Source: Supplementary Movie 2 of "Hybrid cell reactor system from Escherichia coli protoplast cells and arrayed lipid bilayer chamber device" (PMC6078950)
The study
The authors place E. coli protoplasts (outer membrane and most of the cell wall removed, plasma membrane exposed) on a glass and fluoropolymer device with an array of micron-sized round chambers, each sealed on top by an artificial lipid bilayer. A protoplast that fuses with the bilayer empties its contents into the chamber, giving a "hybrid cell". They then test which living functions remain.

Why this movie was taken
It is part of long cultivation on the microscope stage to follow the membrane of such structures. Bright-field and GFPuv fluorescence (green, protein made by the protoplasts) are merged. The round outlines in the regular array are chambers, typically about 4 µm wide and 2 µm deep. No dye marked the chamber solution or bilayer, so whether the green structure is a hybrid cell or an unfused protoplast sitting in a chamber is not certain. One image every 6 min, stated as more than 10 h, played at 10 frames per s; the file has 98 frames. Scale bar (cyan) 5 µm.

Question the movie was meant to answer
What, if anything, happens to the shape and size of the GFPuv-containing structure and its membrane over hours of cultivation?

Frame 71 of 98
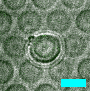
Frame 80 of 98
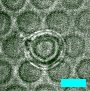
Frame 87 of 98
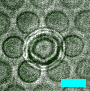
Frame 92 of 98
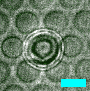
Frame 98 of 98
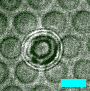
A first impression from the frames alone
GFPuv stays at the chamber footprint while the membrane outline moves beyond it. Seen: as the dark edge moves outward, GFPuv remains in a disc and later a ring at the original chamber position, with at most a trace in the new rim zone. Its total falls much faster than in the previous six hours (notes: about one third lost in under an hour, against about one quarter over six hours). Established: in a single freely mixed compartment, GFPuv would spread through the new volume within seconds and its total would be conserved. Inference: there are two compartments, the chamber content and a protein-poor lumen or flat sheet above it, and the chamber content is leaking. This is the best evidence here for contents held in the chamber, but a burst protoplast over a chamber is possible.

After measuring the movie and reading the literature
Glow stays in the pit as membrane bulges
As one bacterial membrane structure bulges over its tiny pit, its green protein still appears only within the pit and fades quickly, but a microscope that images a thin layer could show the same picture even if the protein also filled the bulge, so a walled-off bulge is not shown.

The tests that would decide this (z-stack, bleaching, second dye) cannot be run on single-plane movies, so the mechanism is untested.

Seen, in one structure: between frames 62 and 75 the outline grows from 2.35 to 3.45 um in radius while the GFPuv disc keeps a chamber-sized edge. The rim gains 9-16% of the disc signal. Total GFP, falling at 0.056 per hour for six hours, then falls at 0.62 per hour. None of six neighbouring chambers fills.

The two-compartment inference does not follow from this picture. Imaging was confocal, and fused contents can dome above the chamber. A slice inside the chamber shows a chamber-sized disc whatever lies above. The one focus jump, at frame 63, removes about 58% of GFP from even a wide aperture, so light from out of plane is poorly recorded. Neighbour outlines keep a different contrast afterwards, so the plane probably changed as the fast loss began. Weaker rings then appear on neighbours too, so the late ring is partly non-specific.

The other movie (one structure) also has a GFP-dark bulge. It preceded one of two fillings of neighbouring chambers; after both, the connected chambers had similar levels, 167 and 170, then 94, 104 and 94. Contents can therefore come to be shared after a dark bulge, although a partition that broke at that moment would do the same.

Several measurements go against a simple mixed, diluting compartment. In that movie the source did not dim while its bulge grew, with saturation limiting the test, and the bulge sector held no excess GFP. The sum fell at least 13% at the second filling, so strict conservation is not shown. In movie 2 a sphere of the measured radius predicts about 3.5-fold dilution at most, while the fall reaches 7-12-fold. Leakage, upward growth or focus must add to it; these are not separated.

The source paper reports expansion and protrusion and leaves open whether these are hybrid cells or protoplasts. All five main figures were opened; none shows these structures. Enlarged protoplasts can form vacuoles, and swollen vesicles can leak through pores.

I judge thin-slice imaging the likeliest cause of the dark rim, at 0.55, with a separate protein-poor space at about 0.2-0.25. What is left as new is a measurement on one structure, not a demonstrated compartment.

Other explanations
(1) GFP-rich chamber below a separate protein-poor lumen, vacuole or flat sheet: about 0.25. For: dark rim in 2 of 2 structures; source not dimming during movie 1's bulge; edge-high ring; vacuoles are known in enlarged bacterial protoplasts. Against: a thin slice gives the same image, the neighbour later fills, and part of the ring is also on empty neighbours. A partition that broke at filling is not excluded.
(2) Bulge too thin to show GFP: about 0.1. For: no dimming in movie 1. Against: movie 2 dims strongly from the start of widening; height unmeasured.
(3) Focus change alone: about 0.1. For: frame 63 and altered contrast. Against: the outline grows and the loss runs on smoothly.
Leakage is a contributor compatible with any of these, about 0.5, mainly after frame 75. Untested: movie 1 also loses about 64% of its summed signal over frames 85-100 in all three chambers.
Bleaching alone: under 0.05, earlier decay only 0.056/h. Display clipping in movie 2: under 0.05.

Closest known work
PMC6078950 (source; passages and all figures opened): nearest. Same movies, expansion and protrusion reported. Left as new: only the measurement that GFP stays chamber-sized and fades faster.
PMC6463199 (opened, passages): E. coli giant protoplasts enlarge (volume doubling 1.12 h) and GFPuv is lower at 22 h than at 8 h. Free cells, no chamber footprint.
PMC7264237 (opened, passages): enlarging E. faecalis protoplasts and L. amnigena spheroplasts make vacuoles; other species, no chambers.
PMC7582836 (opened, passages): review; vacuoles in enlarged protoplasts, including E. coli.
PMC4197780 (opened, passages): osmotically swollen lipid vesicles lose solute through transient pores. A model for the late loss; pores are not seen here.

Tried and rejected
My earlier claim that GFP was conserved within 1% at movie 1's second filling: withdrawn, after inverting the blend the sum falls at least 13%. My earlier claim that dark bulges preceded both fillings: narrowed to 1 of 2. Dilution as a sufficient cause: rejected after about frame 78 and unsupported in movie 1. Conservation at movie 1's first filling: not testable, source saturated. Every sixth frame of movie 1 repeats the previous one, so frame counts overstate images there. Clipping and bleaching alone: rejected for movie 2.

